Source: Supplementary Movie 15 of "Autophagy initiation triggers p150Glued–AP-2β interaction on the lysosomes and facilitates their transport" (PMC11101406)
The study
The authors ask whether and how inhibiting the kinase complex mTORC1, for example with rapamycin, affects the association of p150Glued (a dynactin subunit that can track microtubule plus ends) with the adaptor AP-2, in neurons and in cultured non-neuronal cells.

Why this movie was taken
It belongs to the checks on microtubule behaviour. It is the vehicle control (DMSO, the drug solvent; label in frame), and from the file order it is paired with a rapamycin movie (Movie 16). The cells are living Rat2 rat fibroblasts expressing EB3-GFP (green), which marks the plus ends of dynamic microtubules; these appear as moving comets. It is a single panel from one fluorescence channel. The general methods give 0.1% DMSO or 100 nM rapamycin for 2 h; the exact treatment time for this movie is not restated. Frame interval, total duration and scale bar length are not given in the available text, and no clock is printed.

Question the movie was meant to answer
How do EB3-GFP-marked plus ends behave in vehicle-treated cells, as the baseline for comparison with rapamycin?

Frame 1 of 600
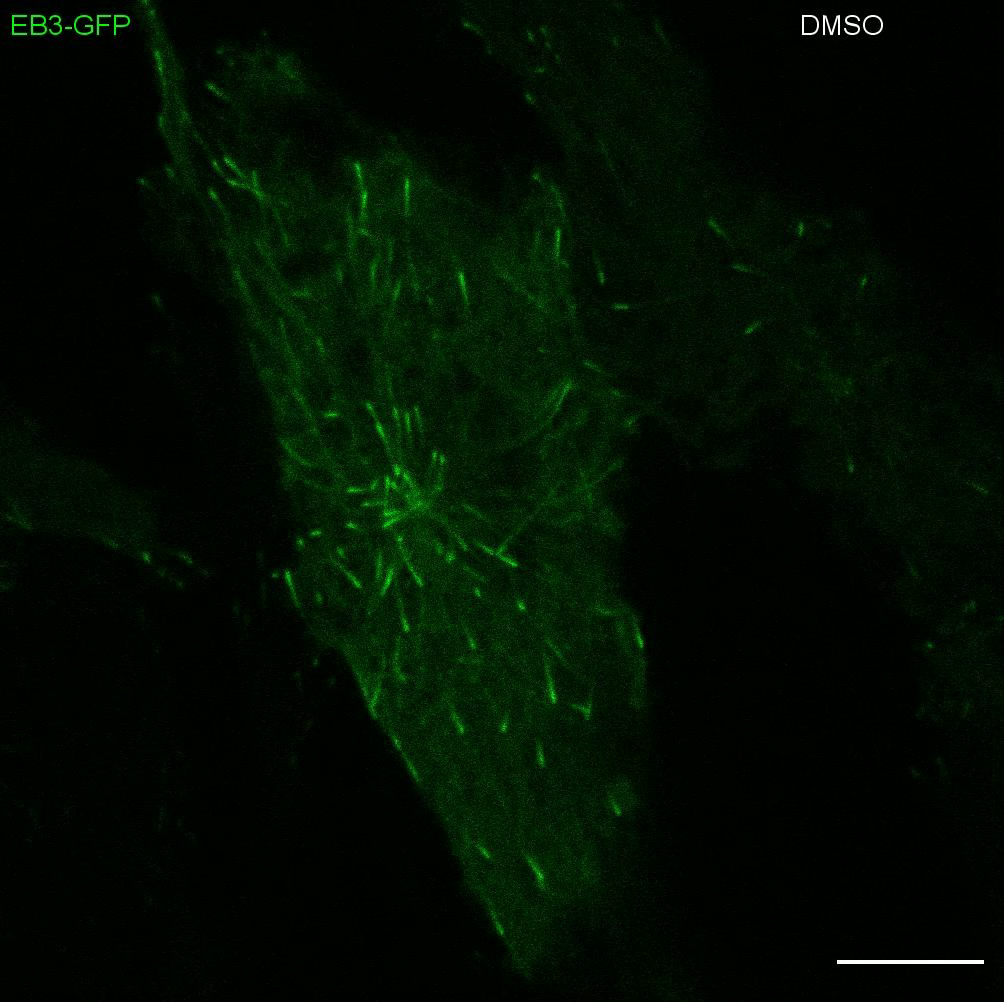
This Rat2 fibroblast is building its microtubules outward from a single organizing centre, almost certainly the centrosome, where EB3-GFP streaks crowd together and point away like spokes. Microtubule minus ends are usually anchored there, while plus ends grow into the cytoplasm by adding GTP-tubulin. EB proteins recognise the freshly added lattice before its GTP hydrolysis and phosphate release are complete, so each comet reports a growing end; in other work it disappears within seconds when that end pauses or shrinks. EBs also recruit other plus-end proteins, including CLIP-170 and p150Glued, which is why EB3 behaviour matters here: if rapamycin altered growth itself, any change in p150Glued could be secondary. This vehicle-treated cell, with mTORC1 not inhibited by drug, supplies the baseline.

At the start, polymerisation is active throughout the cell. Comets lie around the centre, along the long flanks and out to the tapering lower end, many brighter at the end farther from the centre, as expected for outward growth, though one frame cannot show direction. Fainter lines trace microtubule shafts, probably weak lattice binding by expressed EB3-GFP, and the diffuse haze is the unbound pool. Neighbouring cells also carry comets but are dimmer, probably because they express less reporter or lie partly out of focus.

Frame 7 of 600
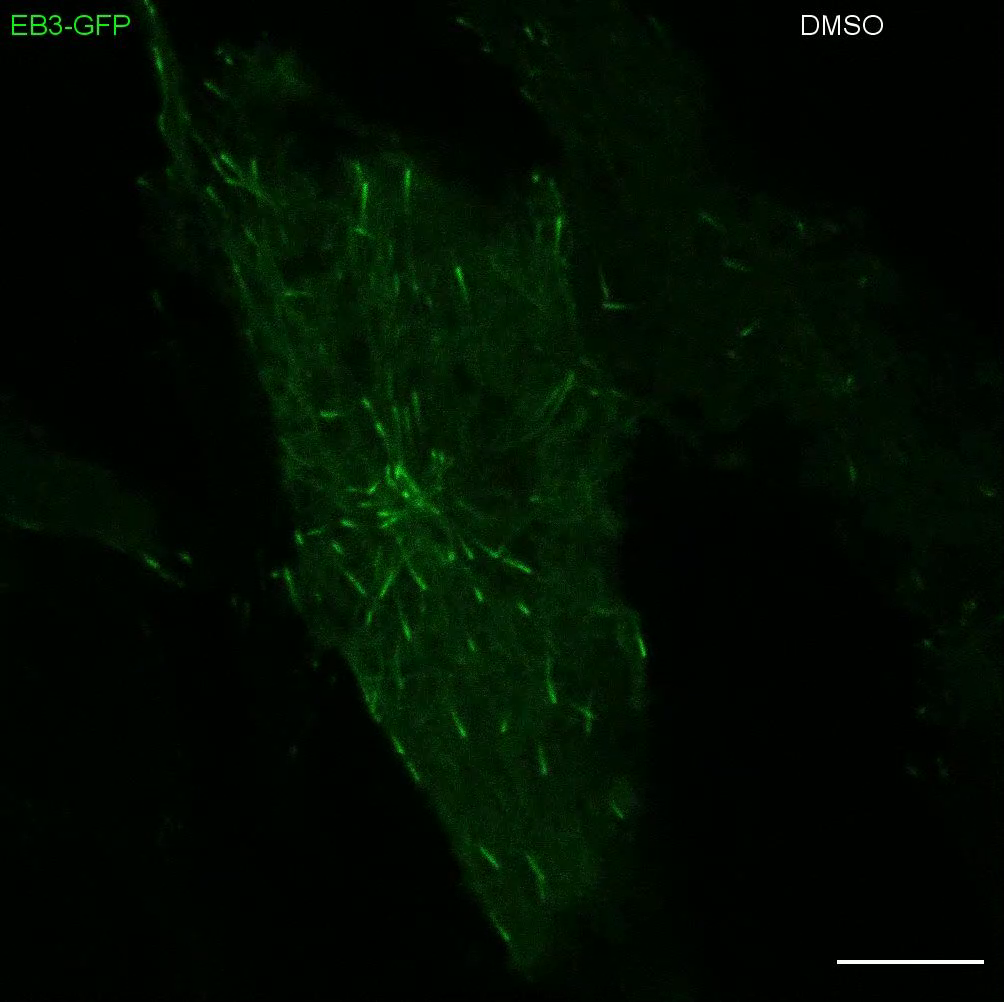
The microtubules are growing outward: comets now shift tip-first away from the presumed centrosome, which confirms the polarity that the first frame could only suggest. The long comet beside the aster runs on toward the cell's side, those above it advance toward the upper margin, and those in the tapering end move toward its tip. Each keeps roughly its own line and moves a little at a time, as expected if new tubulin adds at the tip while EB3 leaves older lattice behind. The comet is therefore a travelling zone of binding, not a particle being carried.

The brighter neighbour shows the same pattern around a faint focus of its own, with comets leaving it in several directions, so each cell probably has its own organizing centre.

The cell outline holds while the tips advance, so growth is not simply cell movement. Some comets above the aster fade, but overall signal also drops slightly, so this does not establish that those ends stopped growing.

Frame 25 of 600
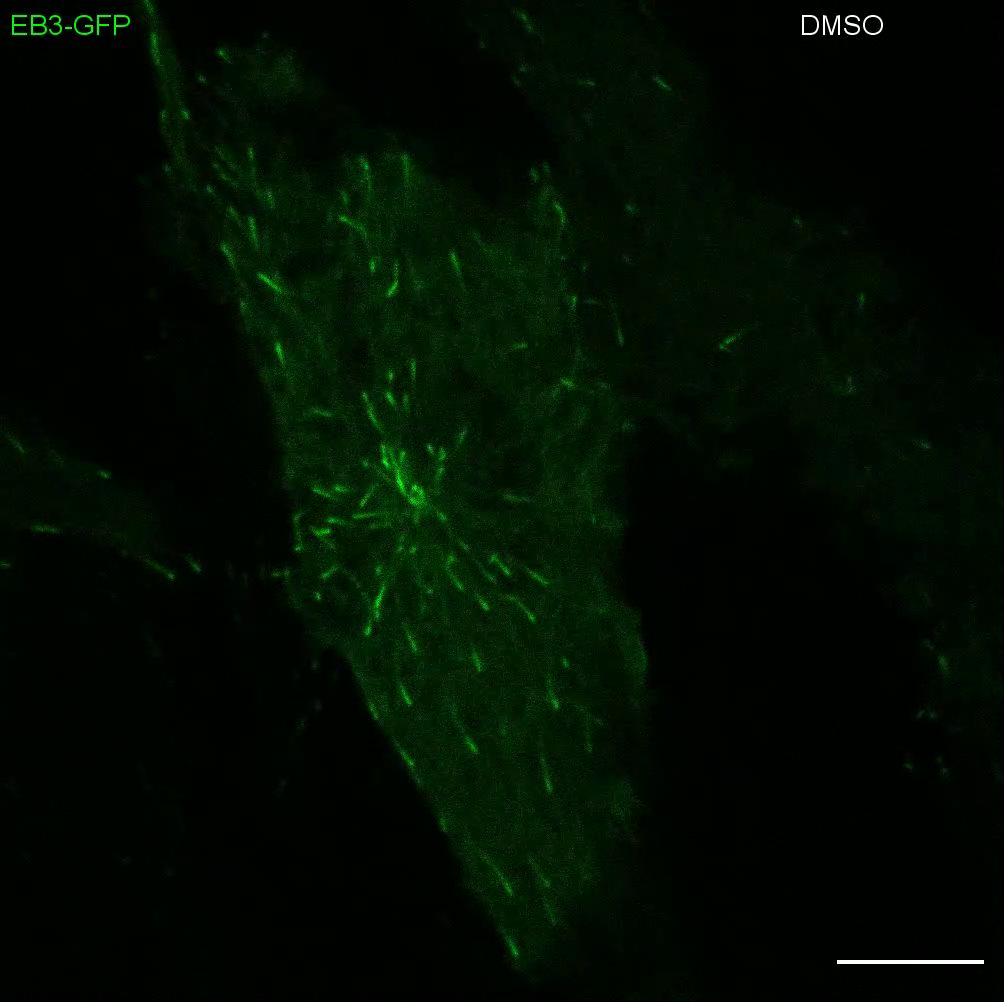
The fibroblast keeps renewing its growing microtubules: as older plus ends move outward, fresh comets form beside the organizing centre, most clearly on the side facing the nearer cell margin. This is what continuous centrosomal nucleation, or regrowth of shortened microtubules, would produce. EB3-GFP also resolves into a small ring at the hub, probably the centrosome itself or newly started ends around it, though a slight focus change could have revealed it.

Growth is not strictly radial. Above the aster, one plus end advances sideways across the outward-running array. On the opposite flank, level with the hub, another advances inward toward the centrosome, so its microtubule must be bent back or start away from this centre. At the border with the brighter neighbour, two plus ends cross and one grows on past, so the microtubules probably lie at slightly different depths.

In the tapering end, comets continue toward the tip. A bright comet at the opposite flank fades after reaching the cell edge, as expected if the end pauses or begins to shrink there, although EB3 loss alone cannot separate these from movement out of focus.

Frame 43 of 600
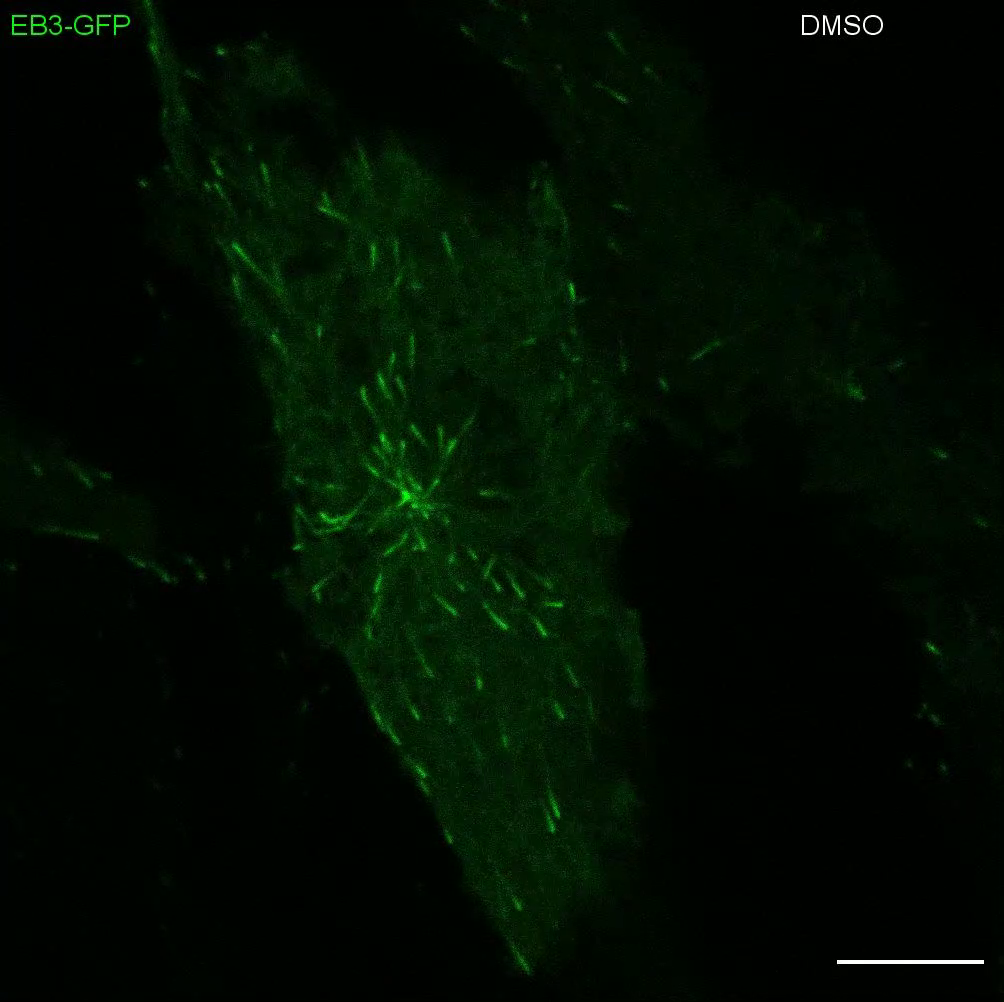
The centrosome is still launching growing ends while the outer array turns over. The small EB3-GFP ring has become a compact focus with short rays, so it was probably a passing arrangement of new ends or a focus effect rather than a stable centrosomal structure. Above the hub, successive plus ends advance as a fan, and a streak toward the opposite flank lengthens along one path.

Between the hub and the nearer margin, growing ends follow curved, converging tracks. These microtubules are probably bending in the limited space or following older ones. Along that same flank, farther up, one comet becomes a much longer streak. Faster growth or slower GTP hydrolysis would extend the EB3-binding zone, but two overlapping ends would look similar.

Toward the tapering tip, ends keep advancing and one reaches the boundary. At the upper margin, a bright comet disappears while others persist inside the cell, which favours local loss of growth there over bleaching, though movement out of focus remains possible.

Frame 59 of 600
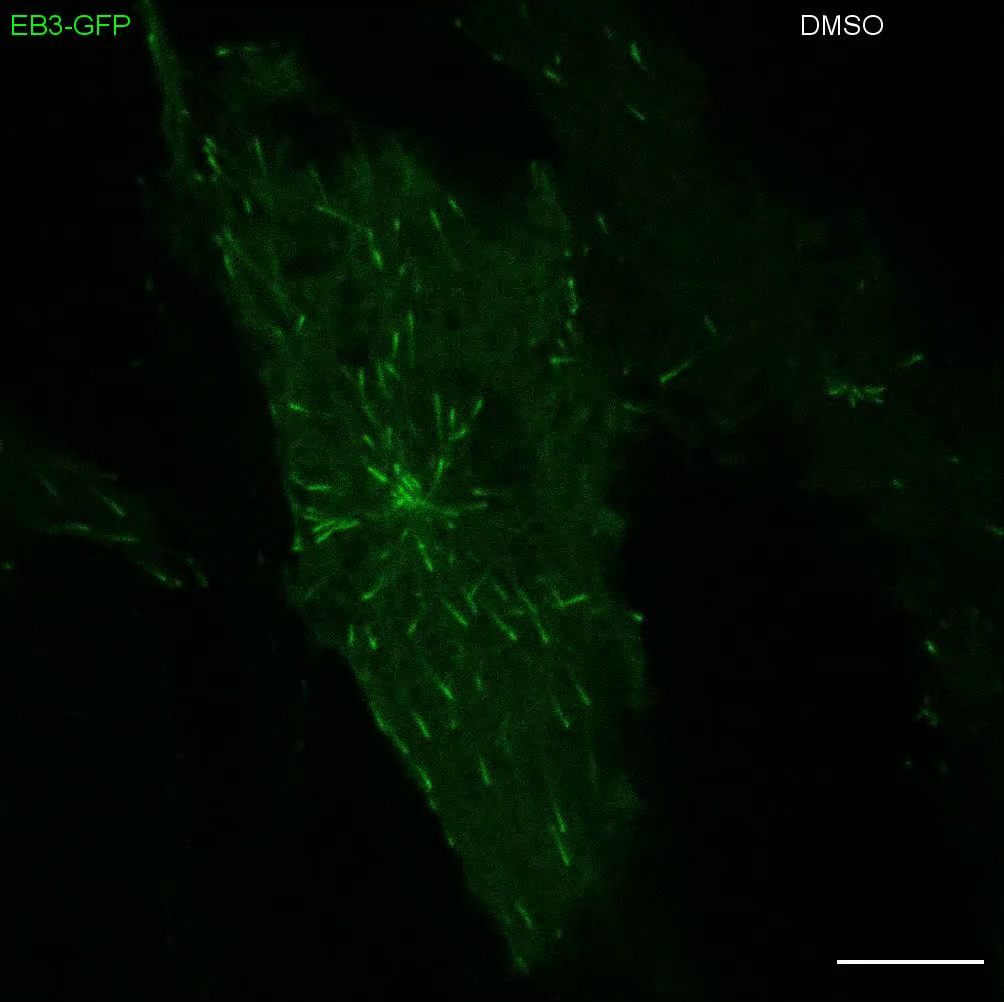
The centrosomal region is releasing several growing ends, so the aster is replaced as its outer ends move away. The compact EB3-GFP focus breaks up into closely packed short comets, while others leave it: one down the cell's long axis, one toward the opposite flank, and one up the diagonal ray, which separates into distinct comets. The ray was therefore probably several ends following similar paths, not one long EB3 zone.

A neighbouring cell does the same: its focus opens into a cluster of short comets pointing both ways. A few nucleation or regrowth events may have started together there, but chance bunching or a focus shift would look the same.

Growth still departs from radial. One end continues sideways toward the opposite flank, and near the upper margin another appears to head back inward, probably on a bent microtubule. At the tapering tip the leading comet fades where it met the boundary while those behind advance, as expected if growth stalls there.

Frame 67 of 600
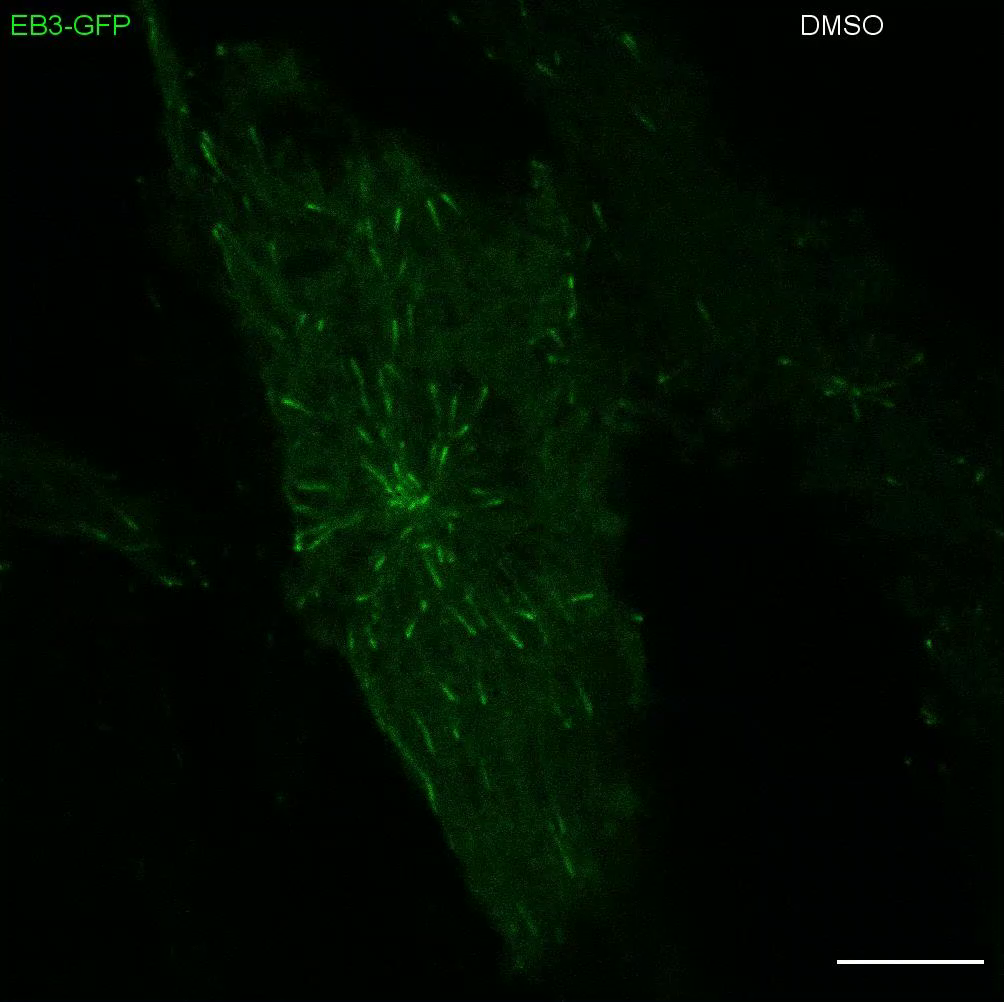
The cluster of growing ends released from the centrosomal region is now dispersing, so the outward flow comes from many microtubules extending at once. Short comets newly separate from the hub toward the tapering end, behind a longer one that has moved ahead. The fan above lengthens outward, and on the opposite flank a gap opens between the leading ends and the hub. The neighbour's tight cluster likewise spreads into a small aster, as expected if its newly started ends elongate; whether they started together by regulation or by chance cannot be told from so few ends.

At the nearer margin, two plus ends reach the edge on converging paths, and EB3-GFP persists at their meeting point. Contact therefore need not end growth immediately: ends may grow slowly against the cortex, or new arrivals may replace those that stop. Farther down that flank, ends run along the boundary, probably because their microtubules bend to follow it. At the extreme tip, EB3-GFP stays weak.

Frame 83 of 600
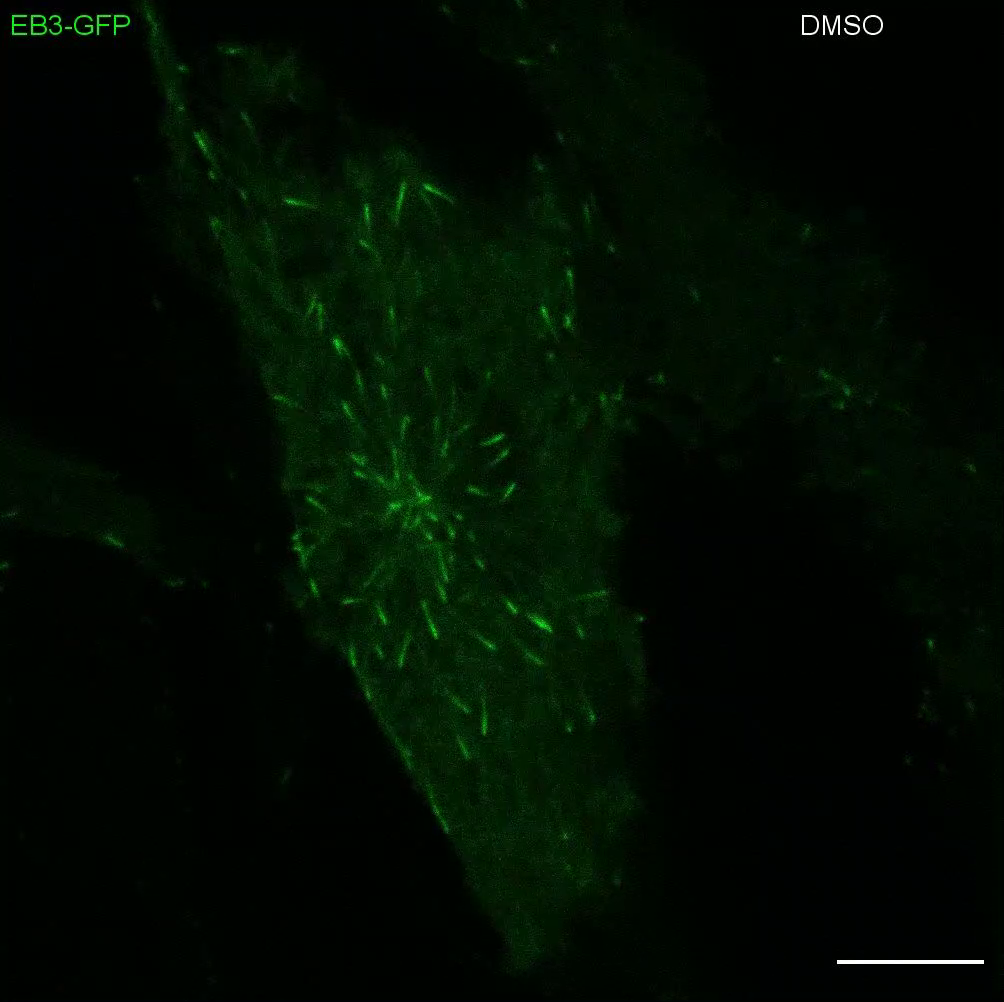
The aster stays active at its hub while the tapering end runs short of growing ends. Plus ends that led toward the tip have lost EB3-GFP, leaving only a few faint comets there, while the next group advances well behind. One end still runs down the nearer flank, hugging the boundary. The leaders probably paused or began shrinking, though loss of focus is possible. Supply from the hub is therefore steady, but its outer reach fluctuates.

Toward the opposite flank, several ends spread from the hub, and some tilt up the cell's axis instead of going straight across. They may be deflected around the nucleus if it lies in that comet-poor region, but nothing here labels it.

Where two ends met the nearer margin, EB3-GFP lingers, then weakens and breaks up, consistent with growth slowing at the cortex before stopping. The neighbour's small aster also thins to a few short comets, so its grouped start was transient or it shifted focus.

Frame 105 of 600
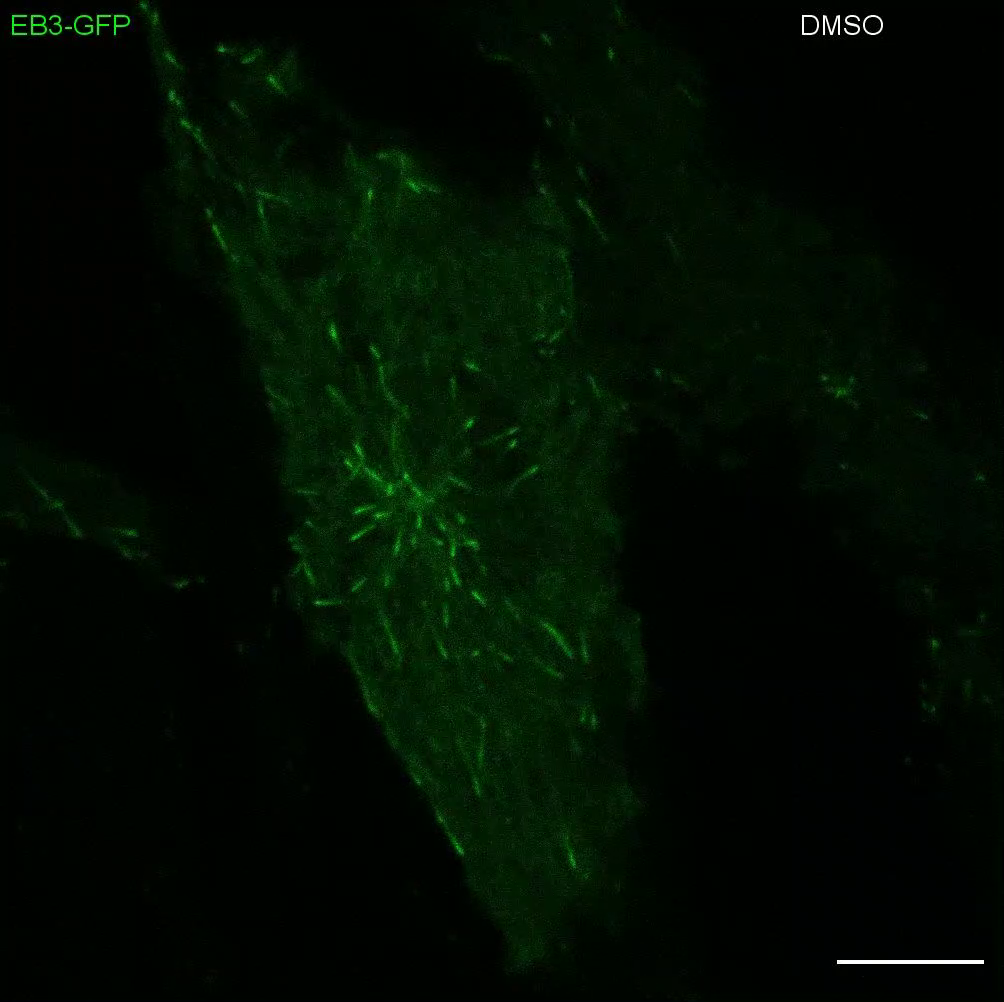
The centrosomal region sends out more growing ends, this time weighted toward the nearer margin, where several short EB3-GFP comets lengthen and separate from the hub. The brighter neighbour's focus also becomes star-like again, so each centre keeps starting ends, though chance bunching of a few starts, or a focus change, would give the same alternation.

One end heading toward the opposite flank draws out a curved track, supporting the idea that something deflects its microtubule, perhaps the nucleus. Growth rates differ: this end advances clearly, whereas one compact comet above the aster stays bright yet gains little ground, so strong EB3 binding need not mean fast growth.

The tapering end regains a bright comet far ahead of the advancing group. It brightens there rather than arriving from the hub, probably after rescue of an existing microtubule or a rise into focus. At the upper part of the opposite flank, separate comets give way to a faint arc along the border, as expected if ends bend along the cortex and lose EB3 as growth slows.

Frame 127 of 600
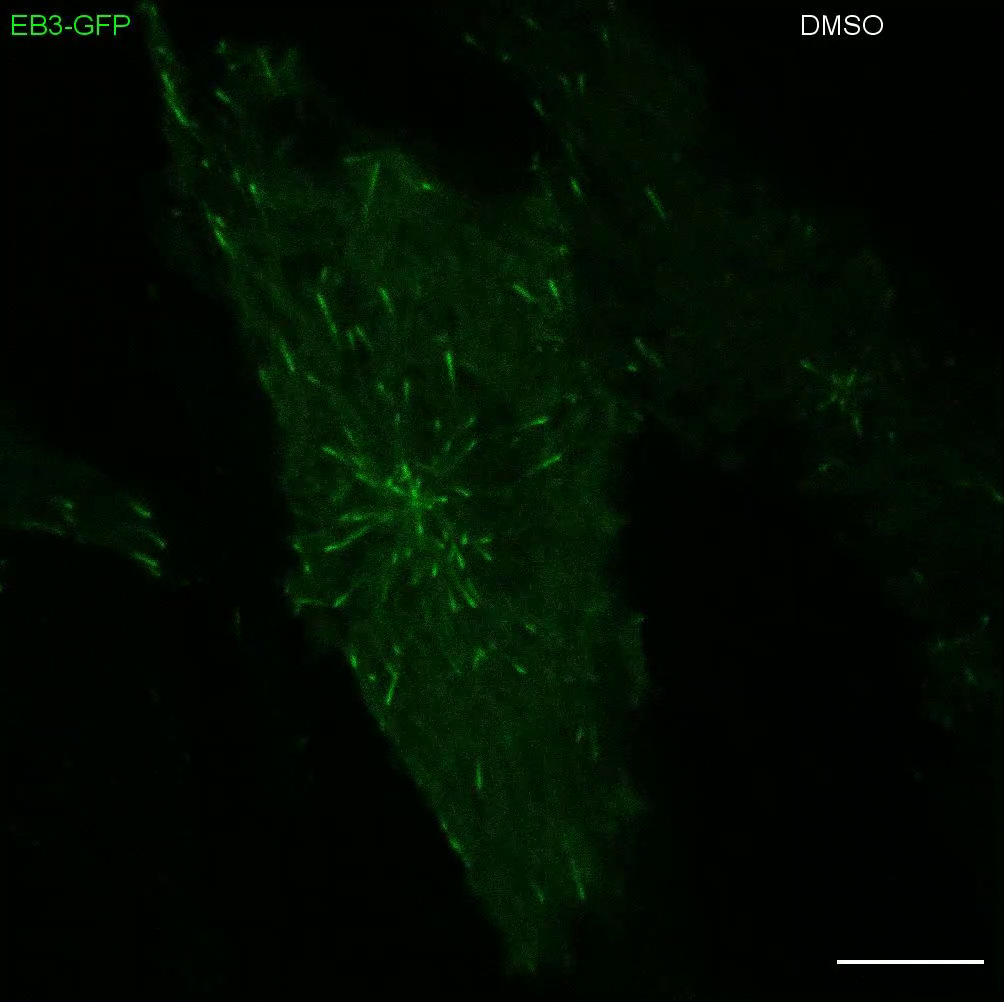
The last group of growing ends now extends outward while the centrosome refills behind it. Toward the nearer margin, the short comets become a spaced fan, and one end tracks all the way to the edge. New compact comets crowd the hub, so nucleation or regrowth overlaps with elongation rather than alternating cleanly with it.

Single ends also change pace. The compact comet above the aster that had barely advanced now lengthens and moves on, as expected if tubulin addition speeds up and stretches the EB3-binding zone. By contrast, the long comet heading down toward the opposite flank thins and disappears, probably through pausing or catastrophe. Another, above the nearer flank, appears to hook toward that edge, though two crossing ends could look alike.

The bright comet in the tapering end continues toward the tip, so it was a genuinely growing end, however it appeared. In the neighbour beside the nearer margin, several ends converge on the tip of its process, while the brighter neighbour's aster spreads into longer rays.

